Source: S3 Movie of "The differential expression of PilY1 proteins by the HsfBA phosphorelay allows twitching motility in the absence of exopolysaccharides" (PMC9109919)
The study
The authors use genetics to study how the soil bacterium Myxococcus xanthus moves over surfaces. It has two motility systems: gliding, which needs the protein CglB, and twitching, in which type IV pili extend, bind exopolysaccharides (EPS) and retract. EpsW is a response regulator needed for EPS production. HsfB is a histidine kinase that passes phosphate to the transcription regulator HsfA.

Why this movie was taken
It is one of a set comparing small colonies of different strains. This strain lacks EpsW and has cglB disrupted, and also carries an hsfB point mutation (allele C4, a premature stop codon) from a genetic screen. Cells lie on a CYE agarose pad at room temperature, filmed with a 40x objective. The single greyscale panel appears to be transmitted light; no fluorescent marker is mentioned. Frames appear to be 30 s apart; the printed clock runs from 00:00 to 31:00, read as minutes:seconds. Scale bar 5 µm.

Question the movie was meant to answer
How do the cells and the edge of the colony behave over time in this strain?

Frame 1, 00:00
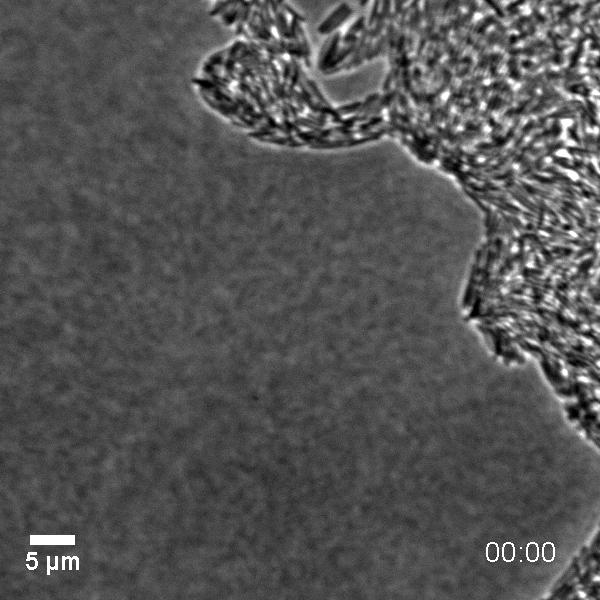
This is a colony of *Myxococcus xanthus* rods whose two motors have been restricted by genetics. Disrupting cglB removes the adhesin that couples the gliding machinery to the surface, so any active migration should depend on type IV pili: a cell extends pili from its leading pole, they bind EPS on neighbours or the surface, and their retraction pulls the cell forward. In other work, EPS also promotes pilus retraction and holds cells together in groups. Losing EpsW should reduce EPS and cripple twitching. The premature stop in hsfB probably truncates the kinase and alters phosphate flow to HsfA, so the movie tests whether that changes twitching in this background, perhaps by restoring it.

At the start, the cells form a dense, cohesive mass with a scalloped margin. Rods lie side by side in small aligned packets along parts of the edge, and a broad lobe projects from the colony, partly enclosing a cell-free pocket with a few rods in it. The open agar holds no isolated cells, as expected without gliding, which normally sends single cells out. The lobe could come from group twitching, growth or how the cells were deposited; one frame cannot separate these, nor show whether EPS has returned.

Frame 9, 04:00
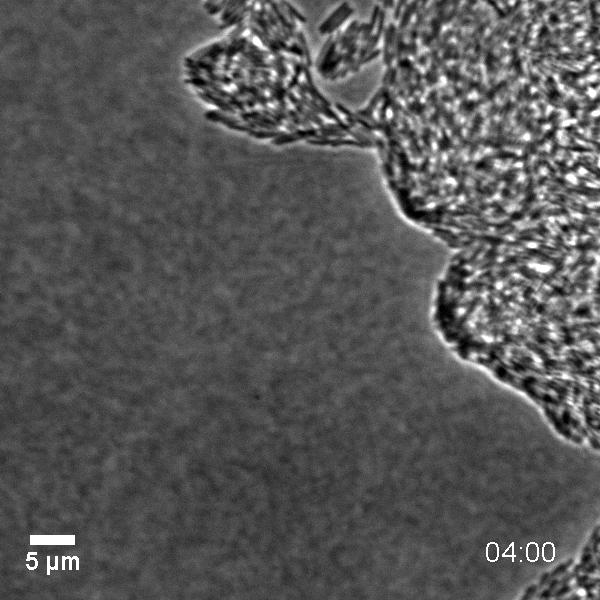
The colony is advancing by active group movement. Two neighbouring rafts of cells push out on either side of a notch: one front gains roughly 6 µm and the other about 3 µm in four minutes, and the separate cell mass across the open agar also spreads. *M. xanthus* takes hours to divide, so growth alone cannot explain this. With gliding disabled, type IV pili are the likely motor, although passive spreading of the wet cell mass could contribute.

The rafts move as cohesive units. Their margin becomes smooth and rounded as rods rearrange behind it, rods run roughly parallel into the notch, and no cell breaks away. Pili pulling on neighbours, while adhesion holds them together, would produce this pattern. The broad lobe gains only about 1 µm and its neck narrows, while the few rods in the pocket barely move, so movement is uneven. This fits restored twitching, but without the parent strain it cannot be credited to *hsfB* or to recovered EPS.

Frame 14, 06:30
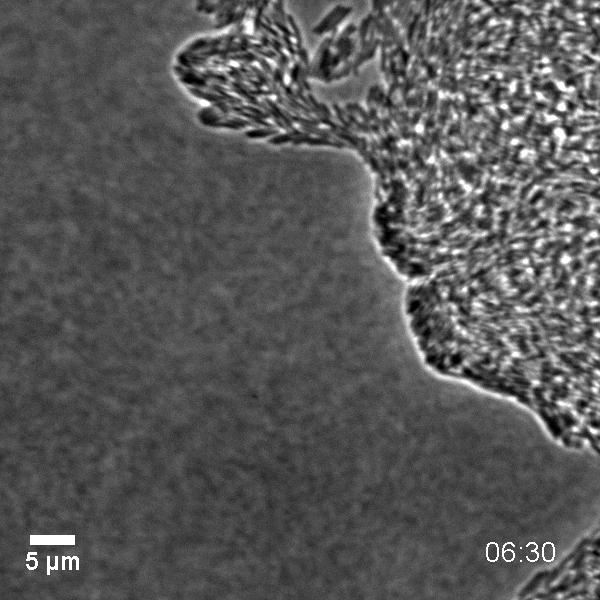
The two rafts keep advancing as one connected sheet: the lower front gains roughly 3 µm in 2.5 minutes and the upper about 4 µm, at least as fast as before. The notch between them travels outward too, as rods enter it from behind and make it shallower, yet a narrow cleft remains at 06:30. Rods behind the edge change places in every frame, so cells are moving within the mass, and no cell leaves the margin. Pili gripping neighbours, or whatever coats them, would probably let cells pull forward while holding the group together.

The broad lobe's tip still gains only about 1 µm, but its rods now line up along its length. The neck has thickened as cells fill the adjoining corner of the pocket, reversing the narrowing noted earlier, so the colony is probably feeding cells into the lobe. The paired rods in the pocket and the separate mass barely move. That contrast argues against uniform wetting or drift and favours contact-dependent twitching, though local fluid flow remains possible.

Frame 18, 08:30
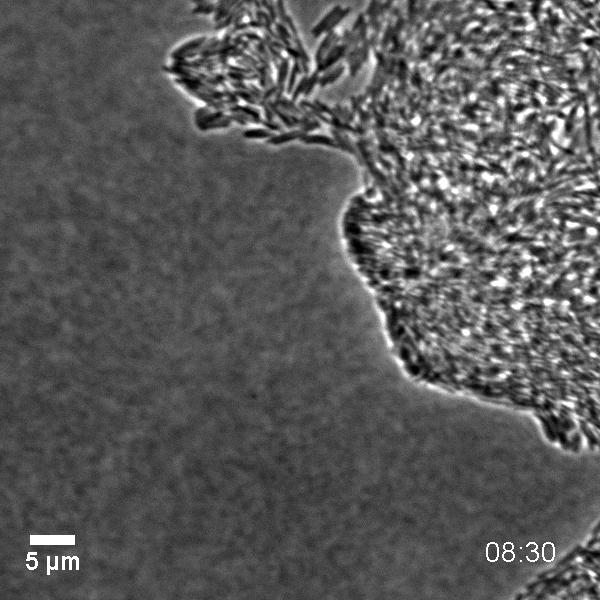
The two rafts merge into one advancing front: the notch between them flattens and is gone by 08:30, so it does close after all. The upper raft gains about 3 µm and the lower about 2.5-3 µm in two minutes, much as before. Just behind the upper front, many rods point toward the agar, an arrangement suited to pole-driven pushing and pulling, and none breaks free. Pili probably pull these cells against their neighbours, but pili and EPS are not visible here.

The margin at the base of the broad lobe stays put, so the upper raft bulges past it and a new indentation forms there. A small packet of rods at the lower margin likewise stays behind. Adhesion or poor local alignment may hold these cells back.

The lobe tip gains only about 1 µm, while rods move into the pocket and bridge it to the cells inside. They travel toward cells already there, as contact-dependent twitching predicts, though capillary attraction could also draw them together. The separate mass hardly moves.

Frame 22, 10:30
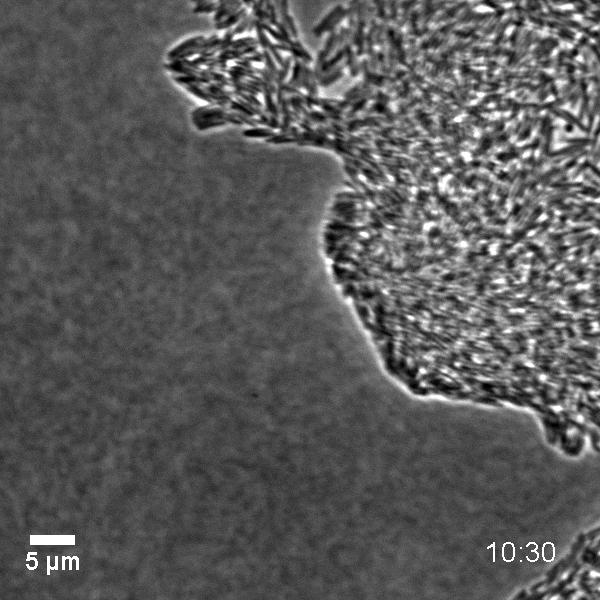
The front keeps advancing as one sheet, but more slowly: the merged edge gains about 2-3 µm at its middle in two minutes and 1.5-2 µm toward either end. The stalled margin at the lobe's base now moves too, by about 1.5 µm, as rods stream in at a slant. The hold noted there was therefore temporary. In the lower half of the front, more rods now point toward the edge, an order that would let pole-driven pulls add up. No cell breaks away.

Cells also fill most of the pocket, while the lobe's tip stays where it was, so this is infilling among existing cells rather than outward growth of the lobe. The packet at the lower margin advances by little more than half a micrometre.

Deeper in the colony, a small gap becomes clearly outlined by straight rods. The sheet is probably thinning there as cells move forward faster than they are replaced, though focus may contribute. Pili remain the likely motor, but passive spreading could also thin the sheet.

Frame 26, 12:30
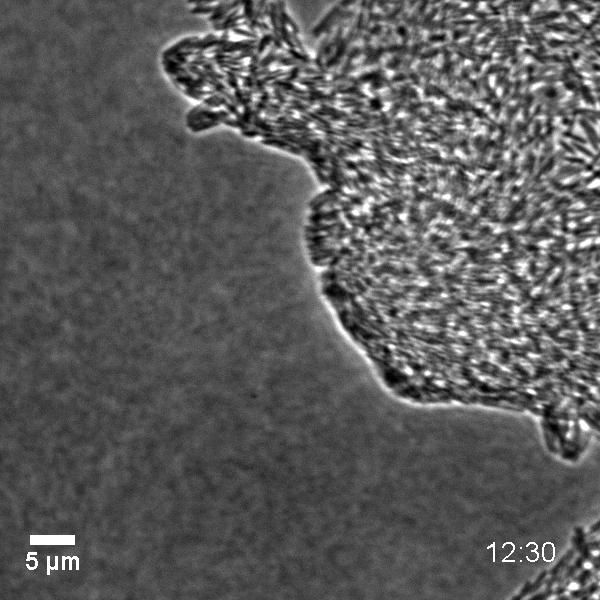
The sheet keeps advancing at about its recent pace: the upper front gains roughly 2 µm in two minutes, while the lower corner gains 1-2 µm. The fastest margin is now the base of the lobe, which moves about 2.5 µm as slanted rods pour into it, so the indentation there becomes shallower. At the upper front, a packet of parallel rods with their poles toward the agar travels outward as a unit. Cells behind it keep changing places and probably push it, or follow by pulling on it with pili.

Cells close the remaining gap in the pocket by about 11:30, yet the lobe's tip barely moves. The packet at the lower margin shifts only about half a micrometre. Deeper in, splayed rods cross the small gap but leave bare agar between them, so the local thinning persists even as cells rearrange around it. Movement remains collective, with no cell leaving the margin. This fits contact-dependent twitching, though passive spreading could still contribute.

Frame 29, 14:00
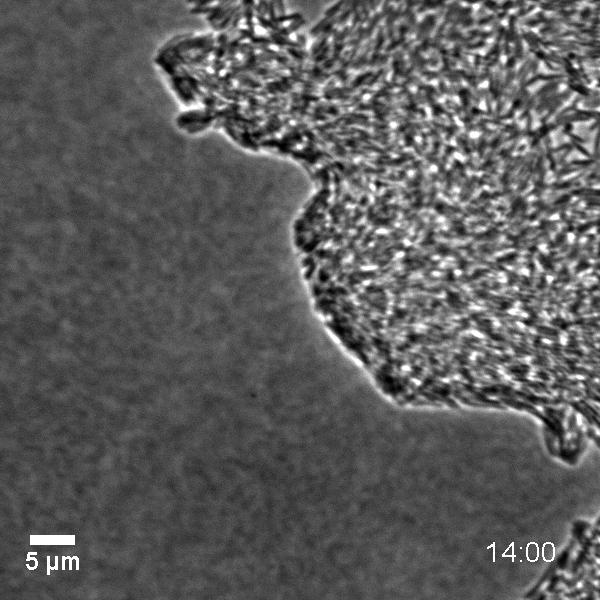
The sheet keeps creeping outward while its cells reorganise within it. In 1.5 minutes the upper and middle front gains about 1-1.5 µm, close to the recent pace, while the lower corner gains about 1 µm. The packet of rods that faced the agar does not last: it loses its order within a minute and rods along the rim turn more parallel to the edge, yet this margin still advances. Progress therefore does not depend on one fixed group of leaders; cells behind probably keep pushing and pulling. Rods briefly line up in a slanted stream toward the lobe, whose tip and lower margin gain up to about 1 µm.

Deeper in, cell-free gaps crossed by straight rods widen, so outflow probably exceeds resupply there. The separate mass changes shape: one stretch of its margin draws back by 1.5-2 µm while a small knob of cells beside it grows about 1 µm toward the colony. Simple outward spreading does not explain that. Pilus-driven pulling could, but local fluid flow remains possible.

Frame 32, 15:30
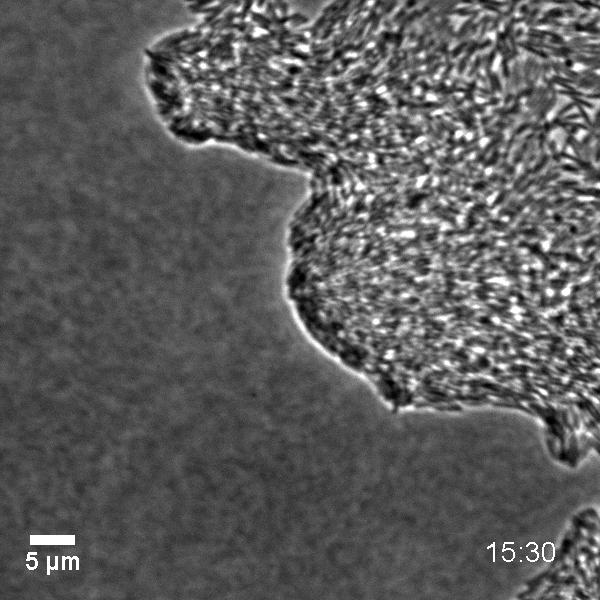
The colony is now pushing out fastest in two places, the middle of the front and the lobe. The middle front gains 2-2.5 µm in 1.5 minutes, several times what its nearly stalled upper shoulder gains, so a slight recess there becomes the leading bulge. Behind it, rods fan inward from the bulge with their long axes toward the agar, an arrangement in which many pole-driven pushes and pulls would converge on one stretch of edge.

The lobe's stalled tip advances by about 1 µm. Its face gains about 2 µm as cells fill the notch beside the small protruding packet, giving a smooth, rounded rim, so cells already streamed into the lobe are probably now extending it. The indentation at its base, the lower margin and its packet hardly move. Gaps persist deeper in, consistent with outflow exceeding resupply.

The separate mass regains about 1 µm where it had drawn back, so its retreat was temporary, and its knob lengthens by about as much. This uneven, cohesive movement favours twitching, though fluid flow remains possible.

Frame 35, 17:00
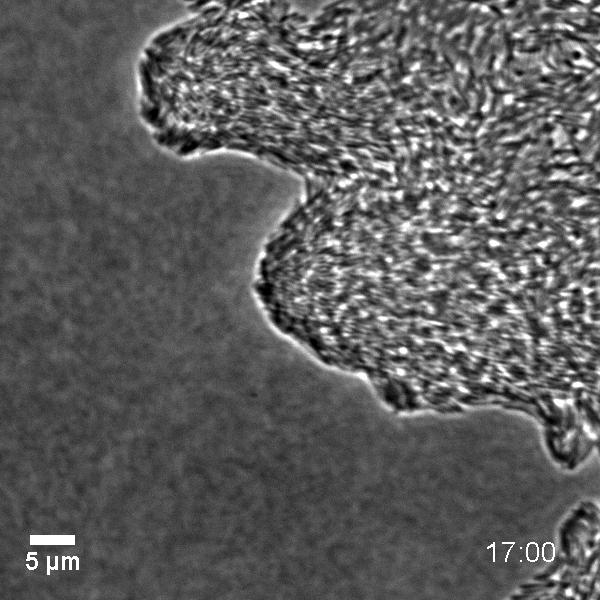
The middle of the front is turning into a finger-like lobe of its own. Its leading edge gains about 3.5 µm in 1.5 minutes, up from about 2.5 µm in the previous interval, and half of that comes in the last 30 seconds. Just before this step, rods deep behind the edge lie mostly parallel, pointing toward the agar. Alignment probably lets many pilus pulls and pushes add up, although one such sequence does not prove cause.

The edge does not spread evenly: the indentation at the older lobe's base hardly moves, and nor does a second small packet of rods at the front's lower corner, so the bulge sharpens between them. Rods bridging the indentation probably stay attached to both sides. In the older lobe, rods line up lengthwise while its tip gains less than 1 µm and its lower rim about 1.5 µm.

Deeper gaps shift and partly refill, so resupply there fluctuates. No cell leaves the margin, which fits cohesive twitching, though fluid flow remains possible.

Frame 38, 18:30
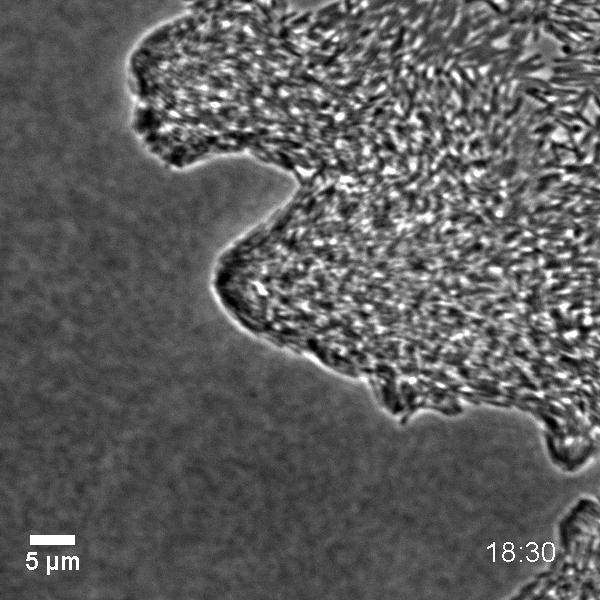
The new lobe is now the colony's fastest outlet: its tip gains about 4.5 µm in 1.5 minutes, with the largest step, about 2 µm, in the last 30 seconds, while its blunt front narrows into a wedge. Inside, rods in the lower half run toward the tip, but order elsewhere is weak at both 18:00 and 18:30. The tip therefore speeds up without a matching gain in alignment, so strict alignment is not needed at every moment. Along its flanks, rods lie nearly parallel to the edge, where pili pulling on neighbours and cell-cell adhesion could confine cells and channel them forward.

Far behind, the sheet thins markedly: densely packed cells give way to individually outlined rods with open gaps. The refilling I noted at 17:00 was therefore short-lived, and the lobes are probably drawing cells from this region faster than they are replaced.

The older lobe and the indentation at its base gain only about 1 µm. The packet at the lower corner becomes a small point as one rod begins to stick out, with its rods still attached. This favours cohesive, pilus-driven movement, but pressure or flow within the mass could contribute.

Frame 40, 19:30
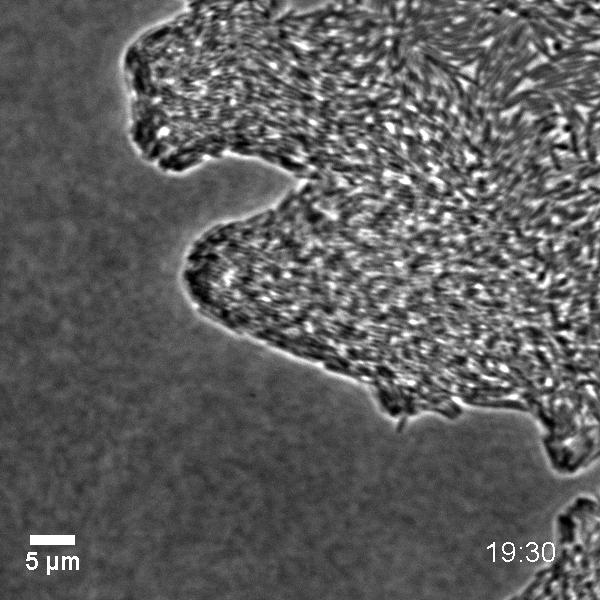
The new lobe keeps extending as a cohesive stream: its tip gains about 3.5 µm in one minute, split almost evenly between the two 30-second steps, so the earlier acceleration has levelled off. Rods inside line up clearly toward the tip at 19:00 and less uniformly at 19:30. The wedge rounds again as its upper flank swells into the bay, probably because cells arriving from behind also spread sideways. The apex of the bay stays pinned, and the older lobe gains only about 0.5 µm although its rods now run lengthwise, so alignment alone does not set speed.

Far behind, rods in the thinned sheet reorganise into curved, side-by-side fans, with small gaps remaining where the fans meet. Cells there probably slide and align against neighbours as the layer stretches toward the lobes.

At the lower packet, one rod pokes about 1 µm onto the agar but stays attached. Adhesion probably holds it, consistent with group twitching, though internal pressure could still contribute.

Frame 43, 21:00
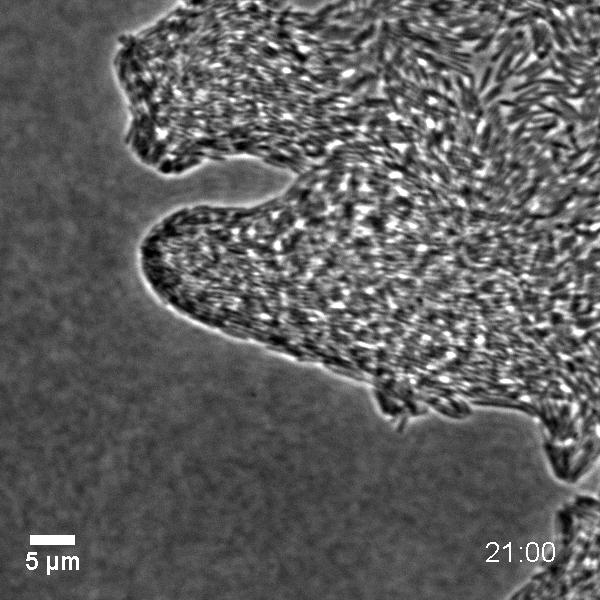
The new lobe keeps extending as a cohesive stream. Its tip gains nearly 5 µm in 1.5 minutes, at a near-steady pace close to that of the last interval. Order inside it is patchy at 20:00, but by 21:00 many rods run lengthwise, especially in its lower half, with little change in speed. Its upper flank also pushes into the bay, so cells spread sideways while the bay's apex barely moves. The older lobe gains only about 1 µm.

The thinning reaches closer to the bases of the lobes. Rods there become individually outlined, and the tight fans behind loosen into looser streams separated by small gaps. The lobes are therefore probably lengthening by drawing cells from the sheet, faster than division could supply them.

The packet of cells that had lingered on the lower margin, nearest the separate mass, now forms a tongue: it narrows to a point and gains about 1 µm, roughly halving the gap. Pili reaching across could pull it, but none are visible, and fluid could do the same.

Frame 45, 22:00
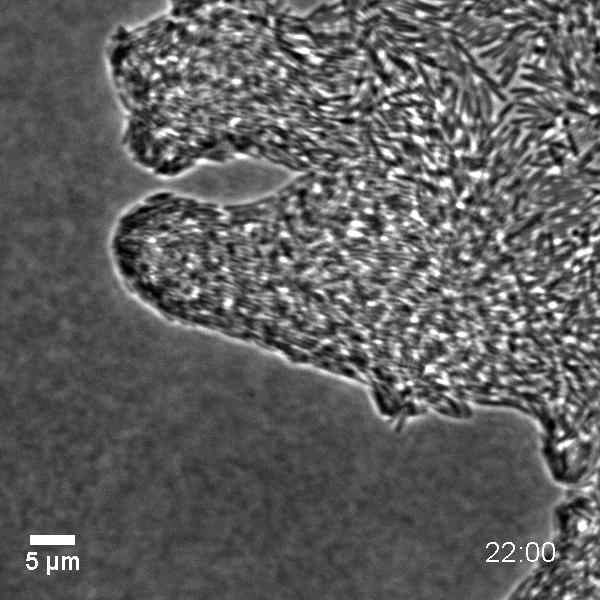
The new lobe keeps streaming outward at a near-constant rate: its tip gains about 3.3 µm in one minute, split almost evenly between the two steps. Supply and forward pull therefore appear balanced. The blunt cap also broadens toward the older lobe, roughly halving the bay's mouth to about 2 µm, while the older tip gains only about 1 µm. The bay's apex stays in place, so cells there are probably being drawn along the flanks instead of filling it.

Rods at the older lobe's base and in the sheet behind both lobes become more individually outlined, so depletion continues to spread toward the front.

The stalled tongue now appears to touch the separate mass, mainly because that mass's edge extends toward it. Pili binding cells or EPS across the gap could draw the groups together, but capillary attraction fits too. The lower packet and its protruding rod stay put and attached, so motion remains local rather than a general drift.

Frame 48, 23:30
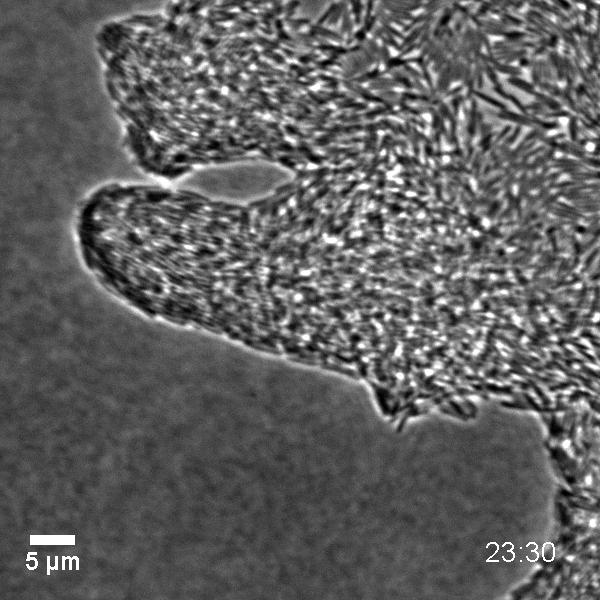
The colony is joining up its outgrowths while the new lobe keeps streaming outward. The lobe's tip gains about 4 µm in 1.5 minutes, somewhat slower than the last interval, and by 23:30 many of its rods run lengthwise. Its upper flank also swells toward the older lobe, whose lower corner stays put, so the bay's mouth narrows to well under 2 µm; the merged bright halos there hide whether cells touch. The bay's inner apex fills in by less than 1 µm, so the bay is closing at its mouth and not from behind.

The tongue and the separate mass now form a continuous band of cells, so their contact was real and lasting. Pili and adhesion probably consolidate such bridges, though capillary attraction could start them.

Behind the lobes, gaps of open agar widen between individually outlined rods, supporting continued depletion of the sheet. The older lobe's tip gains only about 1 µm, and the lower packet keeps its protruding rod attached. No cell leaves the margin, as cohesive twitching predicts.

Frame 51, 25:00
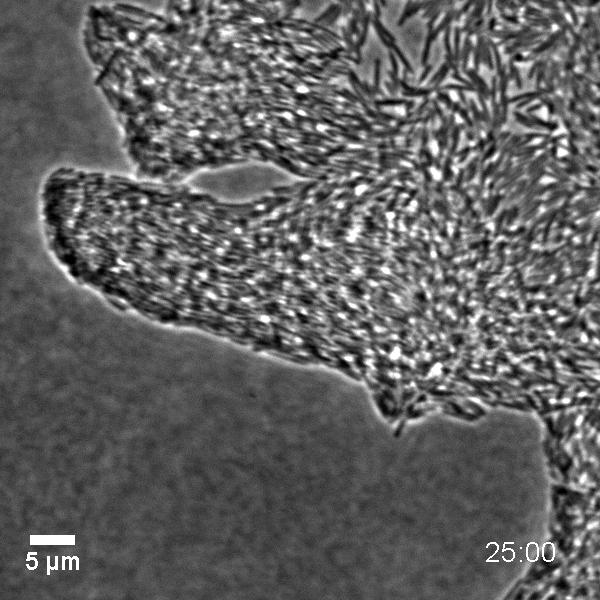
The two lobes have now joined across the bay. By 25:00 rods fill the strip where only bright halos met at 23:30, and the contact has widened by about 1-1.5 µm, leaving a closed pocket of bare agar. The pocket changes little otherwise, so cells link up at the contact instead of flooding in. Pili and adhesion probably secure the junction, though capillary attraction could help.

The new lobe's tip gains about 4 µm but slows with each step, from about 2 to 1 µm per 30 seconds. Rods inside stay largely lengthwise, so lost alignment does not explain the slowing; dwindling supply or drag from the junction might. The older lobe revives: its outer corner shifts by 2-2.5 µm, away from the junction, while rods form a curved stream through its base.

Just behind that base, bare agar opens between scattered rods, supporting continued depletion. No cell leaves the margin, and the lower packet stays attached.

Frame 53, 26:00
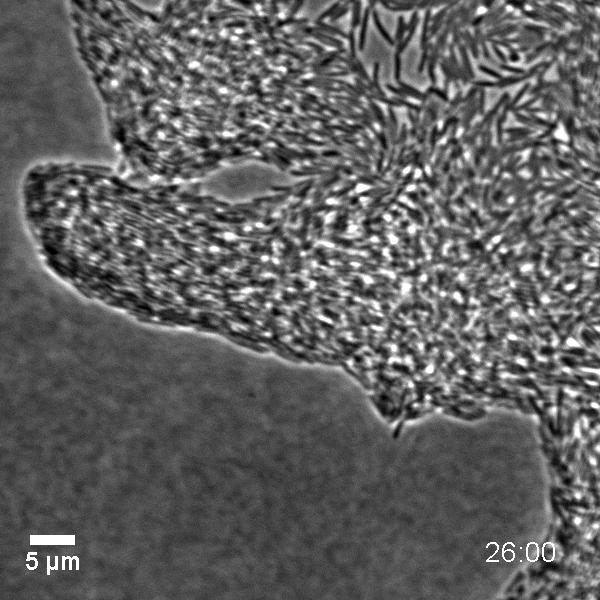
The two lobes keep moving outward while staying joined. The new lobe's tip gains about 2 µm in one minute, about 1 µm per step, so its slowing has levelled off at roughly 60% of its fastest pace. Its rods run lengthwise, clearly so by 26:00. The older lobe's outer margin gains 1-2 µm, and its leading corner leaves the field.

The junction's outer end shifts about 2 µm outward with the lobes, so it is not a fixed anchor; that weakens, but does not exclude, my idea that its drag slowed the tip. The agar pocket shortens from its outer end, yet a tiny opening bridged by thin strands of cells appears in the contact by 26:00. The cells are probably tethered by adhesion and pili while the lobes tug on them, though neither is visible.

Behind the older lobe, bare agar persists as neighbouring rods gather into a curved array, so local alignment does not restore supply there. The lower packet stays put.

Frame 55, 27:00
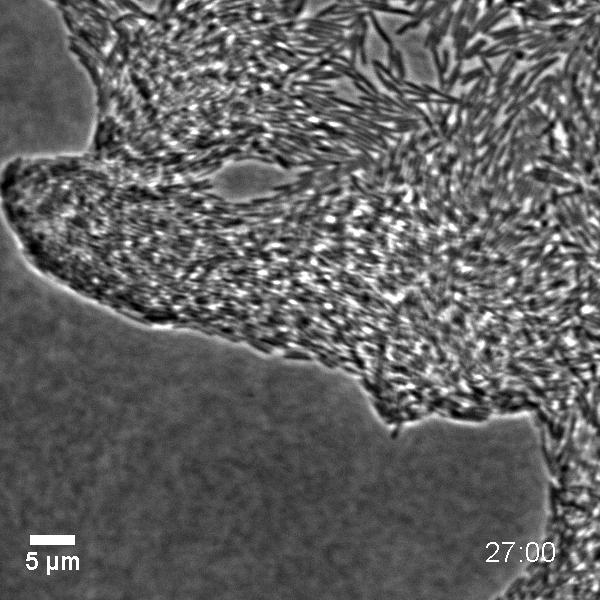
The two lobes are consolidating into one front while both keep advancing. The new lobe's tip gains about 2.5 µm in one minute, slightly more than in the last interval, and reaches the edge of the field. Rods fill the tiny opening in the junction by 26:30, and its outer end moves outward by about 3 µm. The tugging I proposed therefore did not pull the contact apart: cells close it faster than it opens, probably through adhesion and pilus pulls between neighbours. The pocket loses another 1-1.5 µm at its outer end but keeps its width.

The older lobe gains 2 µm or more beside the junction and near the field's edge, but only about 1 µm between, so its margin turns concave. Behind it, the curved array straightens into a parallel stream toward the lobe, bordered by bare agar. That fits renewed supply from an already depleted sheet.

Cells fill a shallow recess beside the lower packet, whose protruding rod stays attached. Movement remains cohesive, though fluid flow could contribute.

